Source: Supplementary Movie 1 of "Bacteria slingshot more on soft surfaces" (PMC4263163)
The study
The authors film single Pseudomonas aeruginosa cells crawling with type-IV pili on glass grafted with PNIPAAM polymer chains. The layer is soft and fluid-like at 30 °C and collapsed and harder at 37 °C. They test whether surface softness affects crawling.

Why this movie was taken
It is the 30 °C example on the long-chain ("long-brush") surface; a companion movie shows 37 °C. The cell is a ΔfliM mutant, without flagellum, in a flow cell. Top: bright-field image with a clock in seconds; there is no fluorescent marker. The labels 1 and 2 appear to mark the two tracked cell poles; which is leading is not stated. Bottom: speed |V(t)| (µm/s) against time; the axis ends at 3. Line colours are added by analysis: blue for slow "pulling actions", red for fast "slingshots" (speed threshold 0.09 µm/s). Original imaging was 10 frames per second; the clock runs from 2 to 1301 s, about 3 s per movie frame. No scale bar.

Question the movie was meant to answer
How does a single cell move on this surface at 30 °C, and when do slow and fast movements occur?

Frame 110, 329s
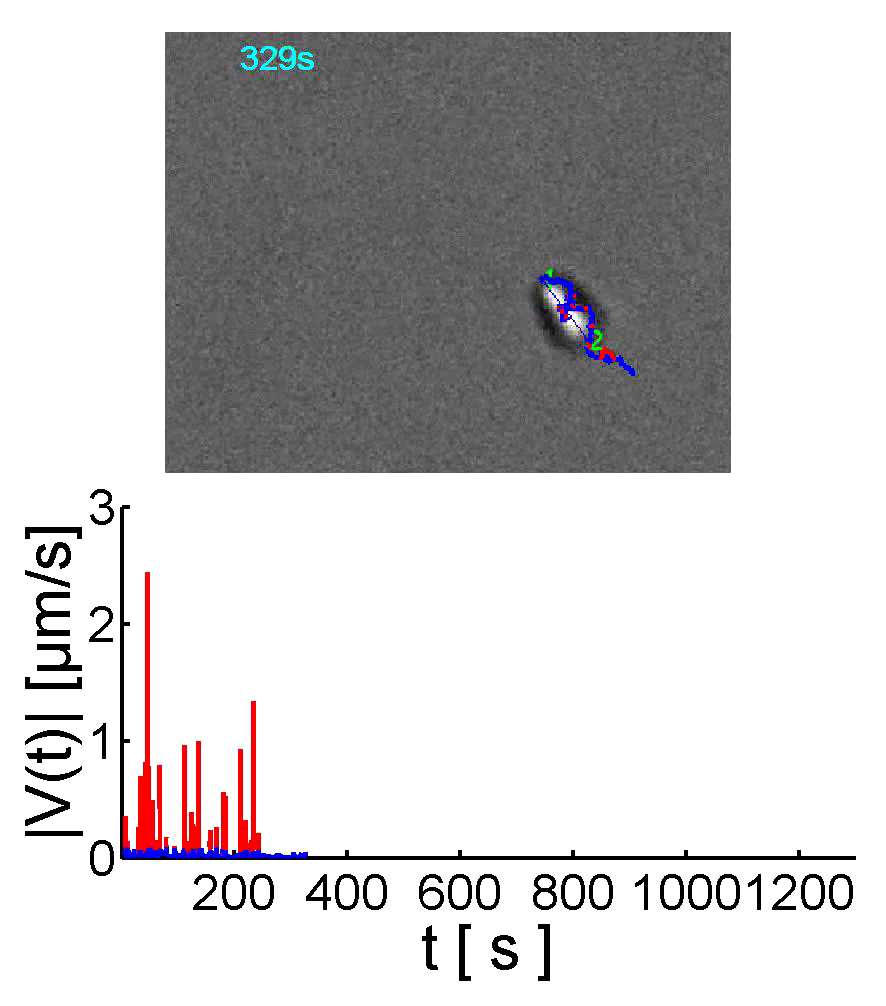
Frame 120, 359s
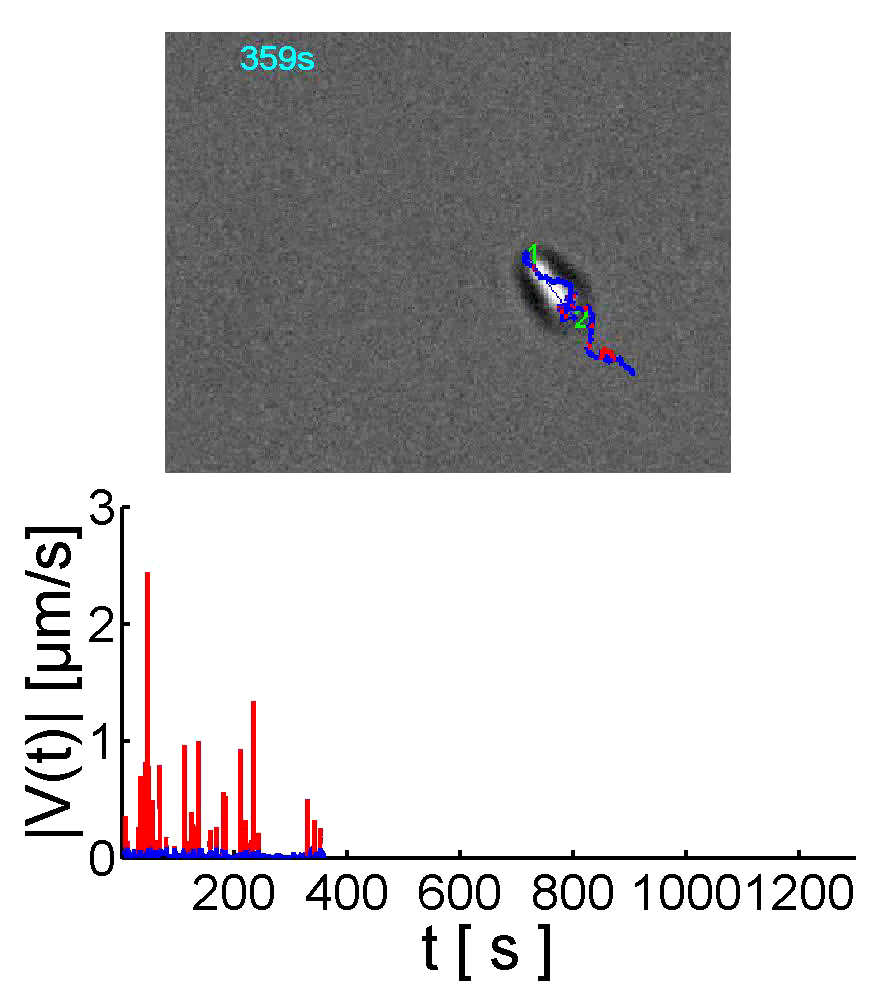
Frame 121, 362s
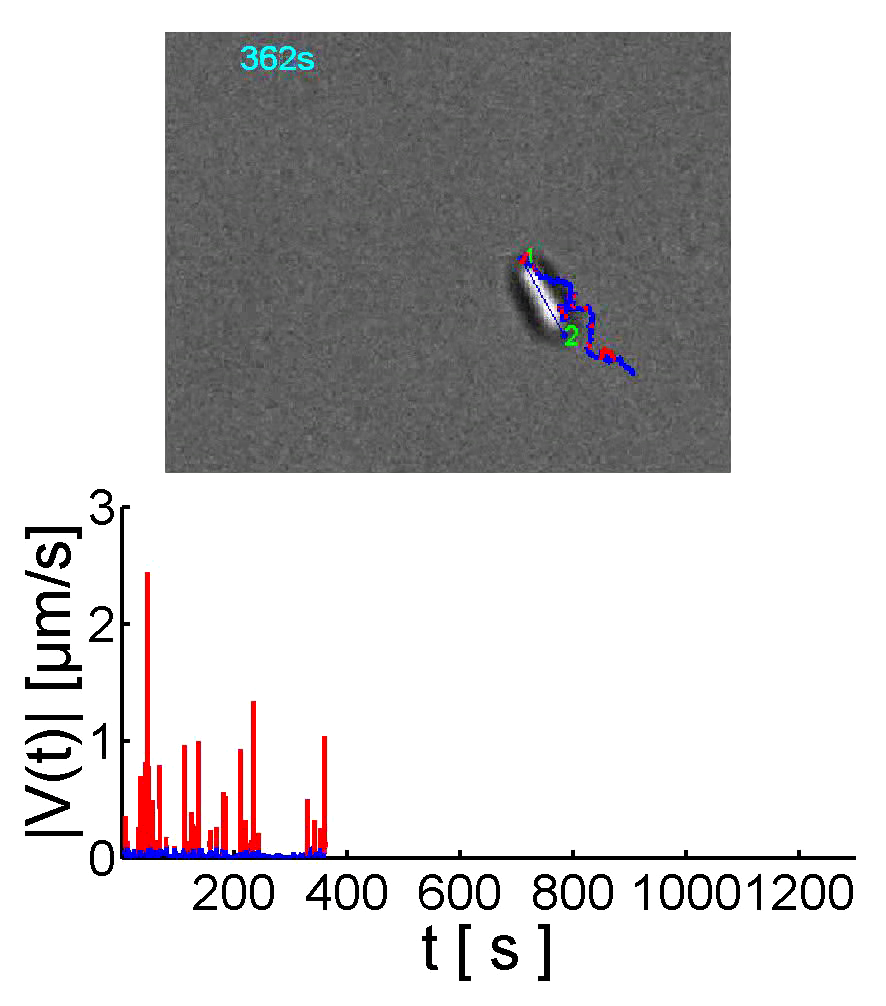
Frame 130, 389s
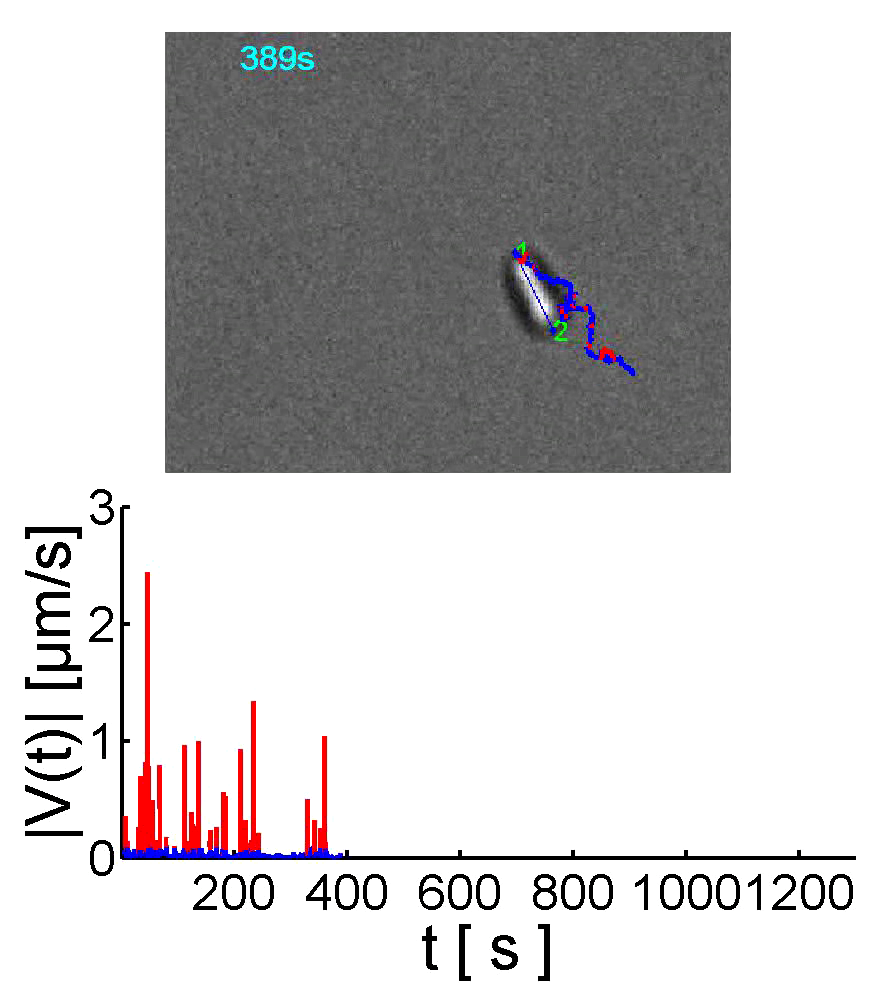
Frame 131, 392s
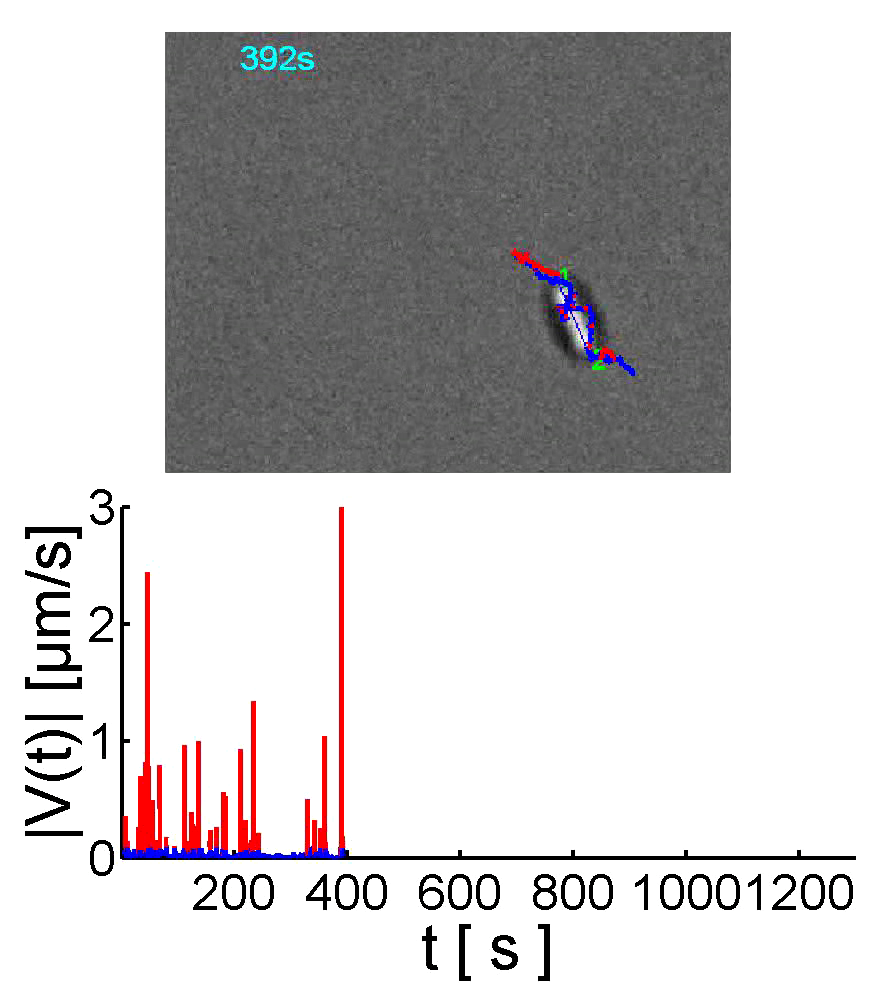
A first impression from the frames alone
Two kinds of quiet: stalled quiet spells tend to end in the largest snaps, gliding ones in small snaps. Seen: snap-free spells in which the cell keeps advancing (about 245-329 s and 473-565 s) end with modest snaps of about 0.5 µm/s or less. Quiet spells in which the body hardly moves (368-389 s, the end of 740-767 s, 854-871 s) end in snaps that reach the plot ceiling. A counterexample is the near-stall around 419-446 s, which is followed first by a small snap and then one of only about 1 µm/s. Inference: motion during quiet, rather than quiet duration, may show whether retracting pili are storing tension. A stall would be a loaded deadlock and a glide would mean tension is being spent or anchors are slipping in the fluid-like layer. If it holds, displacement in the preceding seconds would predict snap size.

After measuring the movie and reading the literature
Do stalled bacteria snap harder than gliding ones?
In this one crawling bacterium, 3 of 10 very fast jumps followed a true standstill, but most standstills ended in smaller jumps, so stillness only hints at the size of the next jump, in line with a published model of two pili pulling against each other.

The reader proposed that a pilus-driven bacterium has two kinds of quiet: gliding quiet ends in a small snap, stalled quiet in a large one, because a stall stores tension. The examples are real. The rule is not established, and tension was never measured.

I digitised the speed plot and tracked both poles. The two long glides carried the cell 34 and 77 px and ended at 0.50 and 0.38 µm/s. Before the snaps at 392, 770 and 872 s the cell moved about 2 px or less over the last 9-15 s, and each snap reached the plot ceiling. Registering raw pixels with the overlays masked agrees, and no frames repeat, so the stillness is not a smoothing effect.

Against the rule, over all 19 quiet spells of at least four frames, slower motion in the last 12 s went with a larger snap only weakly (rho -0.34, p 0.16). Correcting for the definitions tried gives p 0.18, and without ceiling snaps rho falls to -0.16. Using the jump itself as outcome gives rho -0.22. Of 11 clear stalls at or below 0.1 px/s, two ended at the ceiling and five below 0.7 µm/s. Seven of ten ceiling events had other snaps in the preceding 12 s, as did the largest jump, at 890 s. In favour, a post hoc stall/glide split gives medians of 1.03 and 0.25 µm/s (p 0.03), and all five fast glides ended in a first snap of 0.50 or less, though one began a burst of 1.66. Duration predicts nothing.

In the only other movie, at 37 °C, all ten quiet spells ended small, including the one with a still leading pole. It gives no support for stalls ending large, but is too sparse to refute it.

A side result is that fast snaps tend to throw this cell backward: 9 of 11 above 2.4 µm/s against 27 of 111 others. The contrast weakens to p 0.06 when only large jumps are compared. Loss of a front anchor would explain it; this is inference.

The source paper reports snap rates, speeds and directionality, not this relation (figures). The mechanism is already in a simulation paper, PMC5385500: release from a relaxed moving state gives no jump, release from a taut opposed pair gives a fast one. The 2011 slingshot paper could not be opened.

Verdict: real stalls and glides in one cell, a suggestive link to snap size, and a known candidate mechanism. Unclipped 10 fps tracks from the authors' 75 movies could decide it.

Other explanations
1. Chance, with examples picked from the largest events. For: family-wise p 0.18, trend lost without ceiling snaps, 3/10 against a 19/158 base rate is a difference of about two events. Against: sign consistently negative in label and image tracks. About 0.5 for the predictive claim.
2. Stalls are mixed: idle cells with no pulling pilus, and loaded deadlocks. For: stalls end anywhere from 0.13 µm/s to ceiling. Untestable without pili; compatible with the best explanation. About 0.4.
3. Snap-size artefact. At 10 fps a one-frame step plots as step/0.1 s, so the ceiling means a step of roughly 0.3 µm or more (inference); the axis clips it. Plotted speed and 3-s jump correlate weakly (rho 0.30), and with jump as outcome the trend is weaker (rho -0.22). This affects what 'largest snap' means.
4. Tracking or wavelet smoothing faking stillness: largely excluded by registration of raw pixels; no repeated frames (minimum difference 2.8, median 3.88).
5. Time trend, snaps growing late: small for the 19-spell result (rho -0.40 to -0.41 after partialling time) but it removes significance for the burst measure in spells >=6 frames (-0.66 to -0.32).
6. Shear-thinned brush after snaps (paper's model): does not by itself predict a large snap after a stall; untested here.

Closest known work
PMC5385500 (opened; Sci Rep 2017), the nearest. Same: in simulation, release from the slow low-tension mode gives no jump, while release from an obstructed high-tension antiparallel pair gives a fast jump; this is essentially the reader's inference. Different: a model compared with cells on glass; the passages read show no measured relation between pre-snap motion and next-snap size. Left as new: only a suggestive, non-significant trend in one cell on a polymer brush, plus a post hoc backward bias of fast snaps.
PMC5515259 (opened): stalling and wiggling as bipolar-attached motility types; not tied to the next snap in the passages read.
PMC6787227 (opened): flow model that restates slingshot as loss of one of several taut antiparallel pili.
PMC3150923 (original 2011 slingshot paper): tried, not in the open collection; it may contain a related test.
Six searches gave nothing closer.

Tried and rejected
Segmentation trackers failed or were unstable under the overlay and were replaced. Whole-spell speed or net displacement vs first snap: not significant in any definition. Net displacement vs centroid jump reached p 0.05 at >=3 frames only. Duration: no effect. Displacement before every snap, quiet or not: rho -0.08 to -0.12, p 0.12-0.30; number of recent snaps: rho 0.10-0.12, p 0.12-0.20. Backward bias restricted to jumps >=8 px: p 0.06-0.08. Repeated frames rejected. Poorly tracked frames (about 153-156, 301-309, 403-418) left out of the direction tests.

